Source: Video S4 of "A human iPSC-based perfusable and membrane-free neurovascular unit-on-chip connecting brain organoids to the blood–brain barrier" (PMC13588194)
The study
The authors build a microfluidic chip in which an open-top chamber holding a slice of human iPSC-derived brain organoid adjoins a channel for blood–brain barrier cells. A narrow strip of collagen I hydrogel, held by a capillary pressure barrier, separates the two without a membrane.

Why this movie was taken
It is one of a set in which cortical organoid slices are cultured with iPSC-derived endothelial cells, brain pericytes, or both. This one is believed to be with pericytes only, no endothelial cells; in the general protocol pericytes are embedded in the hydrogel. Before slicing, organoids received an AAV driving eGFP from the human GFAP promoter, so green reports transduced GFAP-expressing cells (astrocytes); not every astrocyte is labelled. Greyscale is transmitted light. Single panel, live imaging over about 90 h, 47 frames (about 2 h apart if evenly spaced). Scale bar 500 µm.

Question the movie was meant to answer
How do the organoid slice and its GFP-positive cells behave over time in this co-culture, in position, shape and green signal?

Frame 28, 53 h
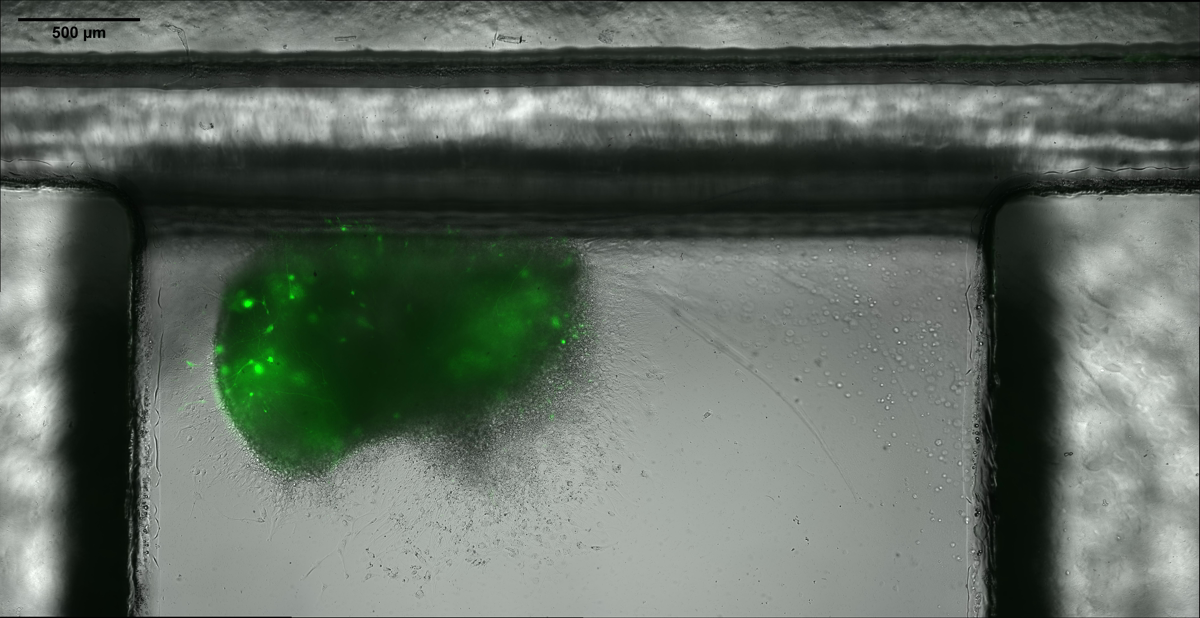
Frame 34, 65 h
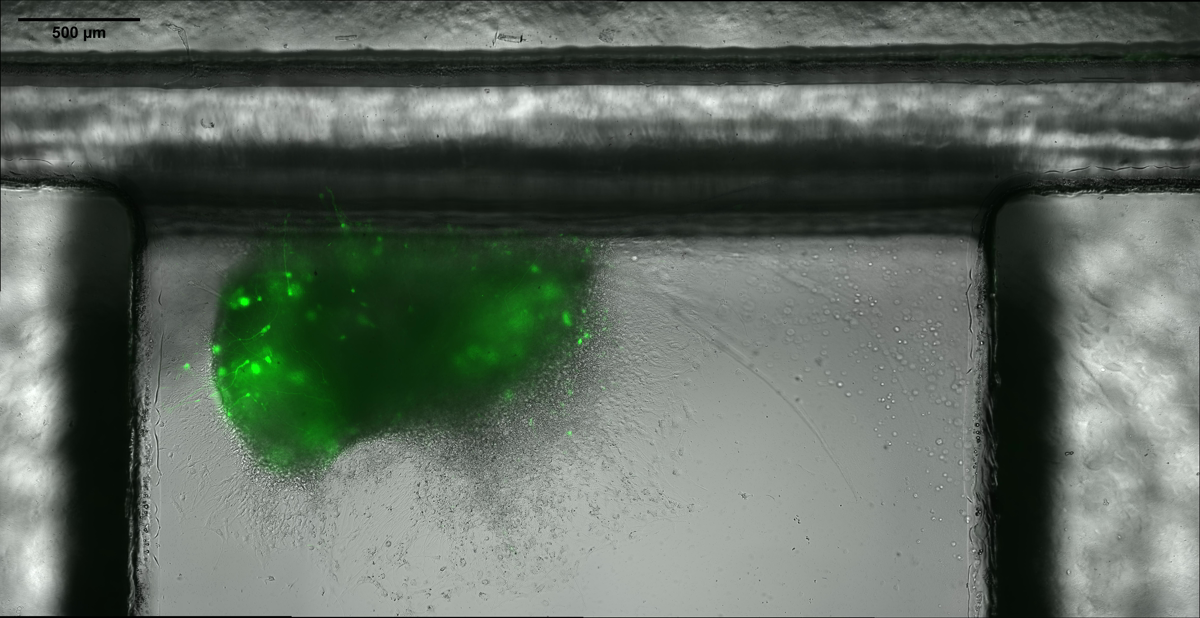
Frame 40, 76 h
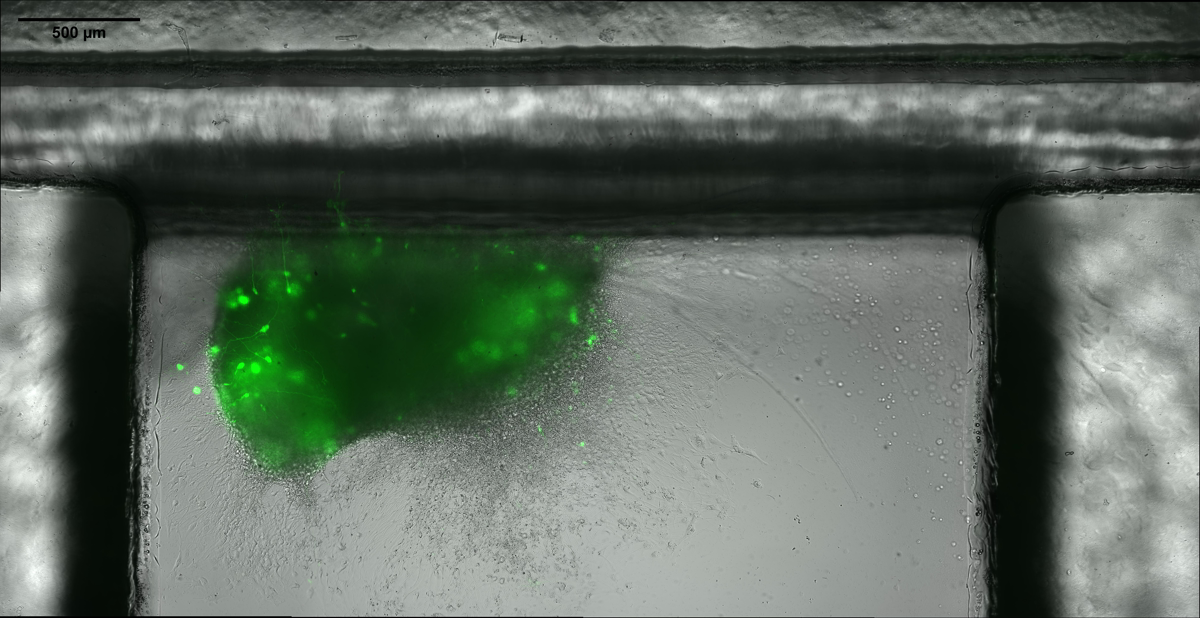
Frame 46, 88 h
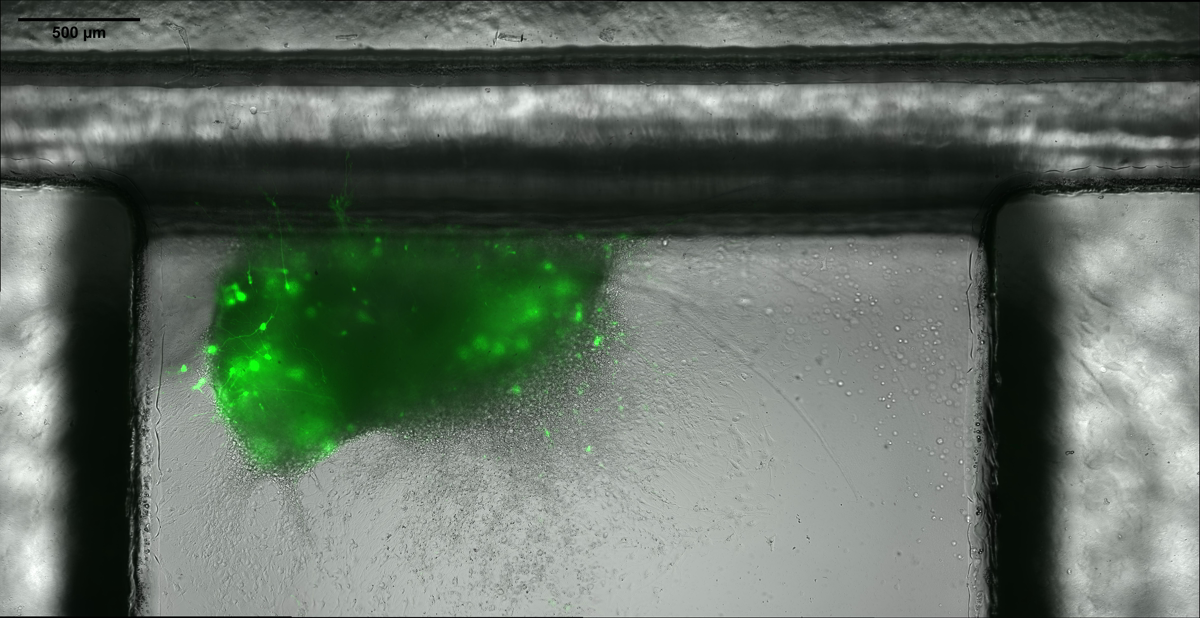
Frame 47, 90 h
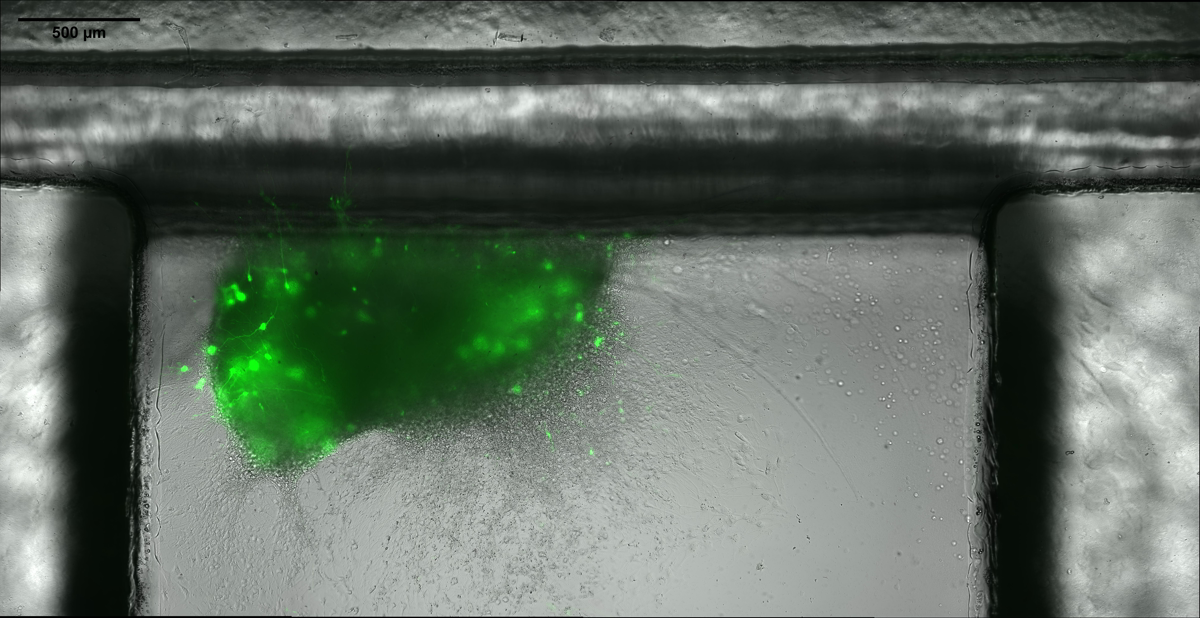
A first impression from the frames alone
Two neighbouring labelled cells send straight, nearly parallel processes toward the gel only after about two days. Seen: from about 47-55 h one, and by 70 h two, thin straight processes run from bodies in the slice across the gel-facing edge, roughly parallel, while other labelled processes inside the slice curve in varied directions. Their bodies stay put. Inference: parallel, late growth suggests a shared cue, such as matrix alignment, interface geometry, or a slowly building soluble signal from pericytes, or maturation of radial-glia-like cells. Two cells cannot prove direction bias.

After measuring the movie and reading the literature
Glial cell arms growing into the gel
In one brain-organoid slice, three groups of green glial cells push thin arms 100 micrometres or more into the neighbouring pericyte gel after about two days, following one short early arm on the first day; the paper already reports the ingrowth, and a shared direction signal is not shown.

The test that matters cannot be run: no pericyte-free live movie is identifiable, and neither collagen nor pericytes are visible. What follows describes one slice.

Both cells the reader named do reach toward the gel. Each carries a thin, nearly straight trunk. The first is continuous by about 49 h and enters the gel band at 57-61 h; the second appears at about 68 h. Both stay within about ten degrees of the edge normal. The first advances at roughly 6 um per hour while its body signal is flat. Chip drift is too small to matter, and a comparison stretch of edge shows no crossings in 21 frames.

Three parts need correcting. A third source, mid-contact, also sends processes in from about 55 h, and its tilt changes by thirty degrees. Near it a short process had pointed at the gel at 10-16 h, about 40 um past the edge; it hooked, and processes then lay along the edge. Deep entry is nevertheless late, as the reader said: no labelled crossing at the deepest line up to frame 30, one to seven later. An isolated spot at 41-45 h blurs that boundary. Finally, one of the two bodies travels about 138 um while reference spots barely move.

A shared cue is neither shown nor excluded. Labelled cells also lie outside the other edges, and in another chip straight processes leave the side away from the gel. Starts are staggered and tips fan. Ordinary outgrowth, leaving a flat edge by the short route, is the simplest account. My orientation statistic went against a perpendicular bias, but it also missed the trunks one can see, so I use it for neither side. None of four other live movies shows labelled processes in the gel, but only one slice lies near it early. The fixed 3D movie shows many labelled columns reaching the vessel layer, some steep and some oblique.

The source paper already says that in a pericyte-only co-culture, citing Video S4, multiple astrocytes sprouted through the barrier gel, and Fig. S3B shows the early process from this slice. Fig. 5B could not be viewed and may show the later ones. Angles, onset, hooking and soma movement are not in the text. Collagen-restructured astrocytes and long-fibred human radial glia make either reading unsurprising. What remains is a possible shift from shallow, edge-following growth to deep entry, at one site in one chip.

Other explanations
1. Local guidance (traction-aligned collagen, pericyte tracks, gel-edge geometry), ~17%. For: A and B near-parallel, 2 of 2; C also gelward; steep columns in s007. Against: edge-parallel processes at C's site at f18-26, fanning tips, oblique columns in s007.
2. Slowly building soluble pericyte signal, ~7%. For: deep crossings 0 at y=195 to f30, then 1-7. Against: short gelward process at 10-16 h (Fig. S3B); outgrowth on other sides.
3. Radial-glia-like long process with moving soma, ~5%. For: B's body moves ~138 um. Against: 1 of 2 cells only; slices in the on-chip slice protocol were 239 DIV; no progenitor marker; migrating astrocytes look alike (established knowledge).
4. Pure artefact, ~1%: drift is ~3.5 px, tips branch and advance, the null count is 0. Reporter filling and widefield depth may still shift apparent onset.

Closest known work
PMC13588194 (opened): nearest; same movie, reports multiple astrocytes sprouting through the gel with pericytes only. Left as new: only descriptive measures (tilt, staggered onset, an early short hooked process, one moving soma) from one slice.
PMC13539182 (passages opened): collagen prints on mouse slices restructure vessels and astrocytes, from day 5; same theme of collagen acting on glia, but printed lanes, mouse tissue, no pericyte gel.
PMC7467727 (passages opened): human outer radial glia have one long fibre that defines their migration path; similar shape, identity not shown here.
PMC8956187 and PMC8980042 (search abstracts only): cell-made contact guidance; mouse astrocytes extending processes to vacant vessel.

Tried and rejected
- Column and dynamic-programming tracing missed process A, which is plainly visible; their zeros are not used. B and C values from them are used for tilt only.
- Hessian orientation by region went AGAINST a perpendicular bias (gel-facing left: 0.08-0.12 within 20 deg of perpendicular at f37-f47, chance 0.22), but it was dominated by near-horizontal structure, probably the chip edge, and missed visible trunks. No population angle bias is claimed either way.
- s006 as negative control: a light strip keeps its slice visibly off the chip edge; weak.
- Outgrowth per side was seen but not counted.

